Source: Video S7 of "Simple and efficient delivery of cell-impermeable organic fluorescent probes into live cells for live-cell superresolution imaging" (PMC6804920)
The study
The authors test peptide vehicles, including one called PV-1, for bringing fluorescent dyes that do not cross the cell membrane into living cultured cells by simple coincubation. They then use the labelled cells for structured illumination microscopy (SIM).

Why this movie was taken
It is a small enlarged region of a dual-colour SIM recording of live human U-2 OS cells. The cells were coincubated for 1 h with PV-1 (4 µM), Tubulin-Atto 488 (5 µM), a docetaxel-based probe for microtubules, and Morph-Alexa 647 (3 µM), a probe for lysosomes. Microtubules appear green and lysosomes magenta (colours inferred from the frames; the text does not give a colour key). There is one panel. The printed clock runs from 00:00 to 03:12 (min:s) over 25 frames, so about 8 s per frame; playback is 4 frames/s. The scale bar is probably 1 µm, as in the matching figure panel.

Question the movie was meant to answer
How does a lysosome behave relative to the microtubules around it over about three minutes?

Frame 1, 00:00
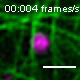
In this living U-2 OS cell, a single lysosome sits in a narrow corridor of cytoplasm between two roughly parallel microtubules, and crossing filaments close off one end of the corridor. The lysosome is a degradative, acidic compartment filled with hydrolases, and the Morph-Alexa 647 probe makes it visible, probably by collecting in its interior. If the bar is 1 µm, it is about 0.5 µm across, a typical size. The docetaxel-based Tubulin-Atto 488 marks the microtubules, some of which may be bundles too close to separate. Docetaxel also stabilises polymerised tubulin, so this network may be less dynamic than an untreated one.

In other cells, kinesins carry lysosomes toward microtubule plus ends and dynein carries them toward minus ends. Opposing motors, tethers and crowding make them alternate runs with pauses. The recording asks which of these this lysosome shows: travel along a track, a switch between tracks, or confinement.

At the start, the lysosome lies against one of the flanking microtubules, where the two signals overlap at its edge, while a thin dark gap mostly separates it from the other. That contact would suit motor attachment or tethering, but adjacency alone proves neither, and one frame cannot show whether it is moving. Another, fainter lysosome probably lies at the edge of the region.

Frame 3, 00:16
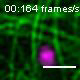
The lysosome has left its position against the first flanking microtubule and moved along the corridor, away from the crossing filaments. It barely shifted in the first 8 s, still overlapping that microtubule, then covered roughly 0.4 µm in the next 8 s (if the bar is 1 µm). A dark gap now separates it from its former neighbour. It has not come closer to the opposite microtubule, because that filament has moved outward, so it sits in mid-corridor, free of clear overlap with either.

A pause followed by a lengthwise displacement fits a short motor-driven run after a tether or opposing motor lets go. In other cells directed lysosome runs have median speeds near 0.6 µm/s (PMC3908945), so this one could have finished between two frames. Loose drift in the corridor could also cover this distance, and microtubule polarity is unknown here.

The microtubules move too: the crossing filaments shift slightly the same way, and the second flanking filament now slants outward. Some drag or flow may therefore contribute, but the lysosome moved farther than its surroundings.

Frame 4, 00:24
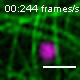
The lysosome has partly reversed, moving about 0.15 µm back toward the crossing filaments (if the bar is 1 µm), and its edge now overlaps the second flanking microtubule. Within 24 s it has gone from contact with one flanking microtubule to contact with the other, but no sustained run has followed.

Both partners closed the gap: the microtubule, which had slanted outward, straightened back toward the corridor by several tens of nanometres, and the lysosome's edge shifted slightly to meet it. Motors or tethers on the lysosome may have caught this filament and pulled the two together, but a fluctuating microtubule could equally have swung into it.

The crossing filaments also shifted back in the same direction, so part of the reversal is probably shared movement of the network or cytoplasm. This weakens the case for a committed motor-driven run; opposing motors or caged jiggling fit at least as well. Whether the new contact holds will help decide.

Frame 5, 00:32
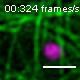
The lysosome keeps its contact with the second flanking microtubule, and the two move sideways together, away from the first. Both shift about 0.15 µm (if the bar is 1 µm) with their signals still overlapping, while the lysosome makes almost no progress along the filament. Keeping contact through a displacement this size favours a physical link, such as motors or a tether, over the chance brush left open at 00:24, though a lysosome pressed against the filament could also push it outward.

The first flanking microtubule moves the same way by only about half as much, so the corridor widens, and a more distant filament hardly follows. Shared flow or drift therefore explains only part of the motion. The partner microtubule now kinks outward just beside the lysosome, suggesting local sideways force on it, source unknown.

The crossing filaments at the corridor's end have also rearranged, and one crosspiece is no longer visible; it may have moved or left focus. The lysosome seems to be riding a moving track rather than travelling along it.

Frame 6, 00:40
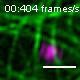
The lysosome and its partner microtubule appear to swing back together toward the first flanking microtubule, but by unequal amounts. Beside the lysosome, the filament moves about 0.2 µm (if the bar is 1 µm), while the lysosome's brightest part shifts less than 0.1 µm, so their overlap deepens. That reversal weakens simple outward pushing by the lysosome and suits a flexible tether or a microtubule bent by forces elsewhere. However, a short filament seen between the two at 00:32 could have moved into this position instead, and overlap in projection does not prove attachment.

The first flanking microtubule stays almost in place, so drift of the whole cell cannot explain the swing. The lysosome again makes little lengthwise progress, which favours local confinement over transport.

The lysosome has probably not divided: its evenly spaced parallel bands are typical of SIM reconstruction when an object moves between the raw exposures. They suggest it was moving during acquisition, leaving its exact shape and centre uncertain.

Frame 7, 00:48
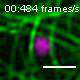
The lysosome has largely come off the second flanking microtubule and returned to mid-corridor, wedged between both filaments with only its margins touching their signals. It moved about 0.3 µm (if the bar is 1 µm), sideways toward the first microtubule and partly back toward the crossing filaments, while its recent partner followed by less than 0.1 µm. The link suggested at 00:32 was therefore short-lived or slack, as with weakly bound motors, or was only close contact.

The first microtubule swings outward by 0.15–0.2 µm beside the lysosome but hardly shifts where it meets the crossing filaments, as if pivoting there. The lysosome may be pushing this filament aside, or cytoplasmic movement may be carrying both; the next filament out does not follow, so whole-cell drift is unlikely. Repeated reversals without sustained travel strengthen the case for confinement in a flexible cage.

The lysosome again appears as one compact body, supporting the view that it did not divide at 00:40.

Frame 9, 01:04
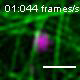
The lysosome regains contact with the first flanking microtubule, where it began, mainly because that filament swings into it. By 00:56 the lysosome had edged less than 0.1 µm toward the first filament (if the bar is 1 µm) while the second moved away. By 01:04 the first filament has bent inward by about 0.17 µm, but the lysosome gives way by only about 0.05 µm, so their signals now overlap along most of its side.

A lysosome firmly fixed to that filament should have moved with it, so the contact looks slack, or the filament has slid over or under the lysosome. The second microtubule moved about 0.15 µm outward in the same direction without lysosome contact, so forces elsewhere are bending the network past a nearly stationary organelle. The filament beyond the first shifted much less, arguing against uniform drift.

The lysosome also crept about 0.1 µm toward the crossing filaments, which brings it back level with its starting place. Its narrower, banded outline is probably motion-related SIM distortion rather than shrinkage. A much dimmer labelled body, probably a smaller lysosome, now lies beside the first microtubule farther down the corridor.

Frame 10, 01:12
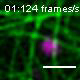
The lysosome has swapped tracks again, letting go of the first flanking microtubule and making its second contact with the opposite one. In 8 s it crossed the corridor by 0.15–0.2 µm and moved about 0.15 µm away from the crossing filaments (if the bar is 1 µm), reversing its recent creep. Both flanking filaments shifted about 0.1 µm the opposite way beside it, so neither carried it across and shared drift cannot explain the crossing. The second microtubule came to meet it and now overlaps one side of the lysosome.

Motors on this filament may have engaged as those on the first let go, but a random excursion meeting a bending filament would look the same. The signal overlap may also mean the lysosome lies above or below the filament.

A faint filament now spans from a bright crossing point on the first microtubule to the lysosome's near end. It could obstruct or tether the lysosome, or merely cross it in projection. Repeated contacts without a sustained run still favour confinement.

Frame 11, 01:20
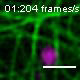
The lysosome now slides along the second flanking microtubule, moving about 0.3 µm away from the crossing filaments (if the bar is 1 µm) with one edge still overlapping that filament. This is its second consecutive step in that direction, about 0.45 µm in 16 s, and the first clear lengthwise movement made while in contact with a track. The bright crossing point on the first microtubule shifts less than 0.05 µm, so network drift explains little of it.

Motors on this filament probably contribute, although the 8 s average, about 0.04 µm/s, is slow for an uninterrupted run. A brief run followed by a pause, or loose sliding down the corridor, would look the same. The overlap has also thinned as the microtubule moved slightly outward.

The faint cross-filament stays behind, separated from the lysosome by a gap, so it was not holding it firmly. Strict confinement now looks less likely, but the lysosome has reversed after such steps before.

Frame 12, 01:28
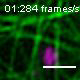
The lysosome has stopped sliding but keeps its contact with the second flanking microtubule. Its brightest part shifts less than 0.05 µm (if the bar is 1 µm), while its signal now overlaps the filament along most of the lysosome's length. A stop without release suits a run-and-pause pattern, with motors stalled in opposition or a tether holding it. A lysosome simply lodged beside the filament would look the same.

The second microtubule hardly moves beside it, so the pause is not a case of riding a moving track. The first flanking filament does bend, its bright crossing point shifting about 0.1 µm toward the second, yet the lysosome does not follow, so the two are probably not firmly linked now.

The cross-filament behind the lysosome is more distinct and may partly block a return, if it lies at the same depth. The lysosome's narrower body and parallel side band probably reflect SIM reconstruction during movement, rather than shrinkage or division.

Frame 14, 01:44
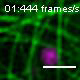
The lysosome stays parked while the microtubules around it move, extending its pause to about 24 s, the longest so far. Its brightest part again shifts less than 0.05 µm (if the bar is 1 µm). By 01:36 the first flanking microtubule has swung back outward by nearly 0.1 µm, and by 01:44 the second has straightened and moved slightly the other way. The corridor therefore widens, yet the lysosome follows neither wall, and only its edge still overlaps the second filament. This weakens the idea that it is simply wedged between them; a slack tether, or unlabelled actin, intermediate filaments or ER, may be holding it.

Between 01:36 and 01:44, the cross-filament and its crossing point on the first microtubule shift about 0.1 µm toward the lysosome, and the filament now touches its near end without displacing it. It could obstruct a return or offer motors another track, if both lie at the same depth.

The lysosome's rounder outline supports the view that its earlier narrowing was a reconstruction effect.

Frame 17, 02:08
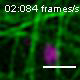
The lysosome remains docked beside the second flanking microtubule, extending its pause to about 48 s. It has only crept back some 0.05 µm toward the crossing filaments (if the bar is 1 µm), close to the measurement limit. Contact persists, and by 02:08 the filament bows slightly inward and their signals overlap more. Such lasting proximity favours a tether, or motors held in a standoff, though local crowding could also hold it. In U-2 OS cells, ER contacts can restrain endolysosomes (PMC8316374), but the ER is unlabelled here.

A much dimmer labelled body, probably a smaller lysosome, appears to pass it on the other track. Having lingered beside the first flanking microtubule farther down the corridor, at 02:00 it is a streak along that track about 1 µm nearer the crossing filaments, and by 02:08 a dim spot lies on the track's far side. If these are one organelle, it averaged about 0.12 µm/s and was probably motor-driven, so this corridor does not stop all movement.

The first track appears as two strands at 02:00, then one broad band at 02:08, suggesting a loose bundle. The cross-filament that touched the docked lysosome is no longer distinct from 01:52, yet the lysosome barely responds, so that filament was probably not what held it.

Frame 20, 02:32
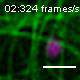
The lysosome's long pause ends. It held almost still through 02:16, about 56 s after it stopped sliding, while the second flanking microtubule swung outward by roughly 0.1 µm (if the bar is 1 µm). By 02:24 the lysosome had followed nearly 0.1 µm sideways, and by 02:32 it had moved about 0.2 µm back toward the crossing filaments. This delayed following suits a slack tether or motors taking up tension, though independent drift could also restore contact.

A microtubule crossing obliquely between both flanking tracks becomes distinct beside the lysosome's near end at 02:24. It hardly moves over the next 8 s, while the lysosome advances by 0.1–0.15 µm and overlaps it. The filament therefore did not sweep the lysosome along; motors may have engaged it, or the lysosome may simply have met or passed under or over it. It could have slid, grown or come into focus here. The lysosome now sits at a junction of possible tracks, and the reversal again favours local back-and-forth motion over sustained transport.

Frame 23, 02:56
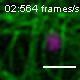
The lysosome keeps creeping back toward the crossing filaments and has now undone its earlier slide, lying level with its starting place but beside the opposite track. It holds place lengthwise until 02:40, then moves nearly 0.2 µm in 16 s (if the bar is 1 µm). That average, near 0.01 µm/s, is far below typical motor runs in other cells, so it suits brief or opposed motor pulls, or a relaxing tether, better than steady transport.

At 02:48 the lysosome and second flanking microtubule swing outward together by about 0.1 µm, then partly return together. The first flanking track barely moves, supporting a loose coupling to the second, though an outer filament also shifts that way, so local flow may contribute.

The oblique microtubule steepens beside the second track and is no longer distinct by 02:56, having perhaps aligned with that track or left focus. The lysosome now occupies the space it crossed, so it was not a lasting barrier. A faint filament along the lysosome's other side leaves it flanked closely, consistent with a flexible cage.

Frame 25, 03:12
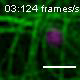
The lysosome keeps creeping toward the crossing filaments in uneven steps. It moves less than 0.05 µm by 03:04, then about 0.13 µm in the next 8 s (if the bar is 1 µm). Since 02:16 it has covered roughly 0.55 µm with no clear reversal, its most persistent movement in the recording. That suits slow or intermittent motor pulling, or cytoplasmic drag, better than purely random jiggling. Some of the crossing filaments shift the same way in the last step, by less than 0.1 µm, so shared movement may account for part of it.

Beside the lysosome, the second flanking microtubule swings outward by about 0.05 µm by 03:04. The lysosome moves with it by a similar amount, then slips slightly back, leaving marginal contact, so any link is slack. On its other side, the thin filament already present earlier becomes clearer. It could be a strand of the first bundle or a separate microtubule, and it closes that side of the cage.

The lysosome ends about 0.2 µm nearer the crossing filaments than it began, and beside the opposite track. Over three minutes it mostly switches neighbours, pauses and shuttles locally, with no sustained transport out of this flexible cage.

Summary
Lysosomes move when motors pull them along microtubules, while tethers, opposing motors and crowding hold them back. In this U-2 OS cell, one lysosome shuttled locally inside a flexible microtubule corridor. It began against one flanking microtubule (00:00), moved about 0.4 µm by 00:16 (if the bar is 1 µm), and touched the opposite one by 00:24. It followed that filament's sideways swing at 00:32 and returned to mid-corridor by 00:48. The first filament swung back against it at 01:04, and it switched again at 01:12. A slide of about 0.3 µm by 01:20 led to a pause of nearly a minute beside the second filament, until about 02:16. Then it crept some 0.55 µm back toward the crossing filaments until 03:12. It finished about 0.4 µm to the side of its start and 0.2 µm nearer the crossing filaments. The wider network drifted slowly the opposite way by 0.1–0.15 µm, so drift did not carry it there. The microtubules bent and rearranged throughout, despite a docetaxel-based probe that may stabilise them.

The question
The movie answers partly. It shows clearly that the lysosome stays among nearby microtubules, alternating small steps, pauses and reversals, and changing which flanking filament it touches: first at 00:00, second at 00:24–00:40, first at 01:04, second from 01:12. The 01:12–01:20 slide and the long pause to 02:16 best suggest interaction with a track; the joint swings at 00:32 and 02:48 suggest loose coupling, whereas at 01:04 a filament moved against it and it barely followed. No sustained transport of this lysosome appears. The movie does not show whether motors, tethers or crowding cause this: signal overlap in projection is not attachment, 8 s intervals can hide fast runs, filament identity between frames is inferred, and this is mainly one lysosome.

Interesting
1. A much dimmer body, probably a smaller lysosome, lingers beside the first track from 01:04, then appears about 1 µm farther along it at 02:00, passing the docked lysosome. In the larger recording of this cell, another lysosome travels about 2 µm. Confinement therefore looks local or organelle-specific, not a general block by the probe. I am confident of the dim signals, moderately sure they are one organelle. Test: faster imaging with a lysosomal membrane marker, with dynein or kinesin-1 inhibited.

2. The lysosome's probe signal falls to about 40% by 03:12, while the microtubules lose only about 12%. Three other lysosomes in the larger recording fall to 43–54%, so bleaching is most likely; local defocus, probe loss or a pH change specific to this organelle is less so. Test: vary the light dose and take z-stacks.

3. The corridor widens from about 0.6 to 0.9 µm, mostly because the second microtubule moves outward, and the lysosome ends nearer it, with a thin filament on its other side from 02:24. Loose coupling or shared local flow could explain this. I am moderately sure of the widening, unsure of the cause. Test: 3D imaging with a docetaxel-free tubulin label and a second organelle as a flow marker.

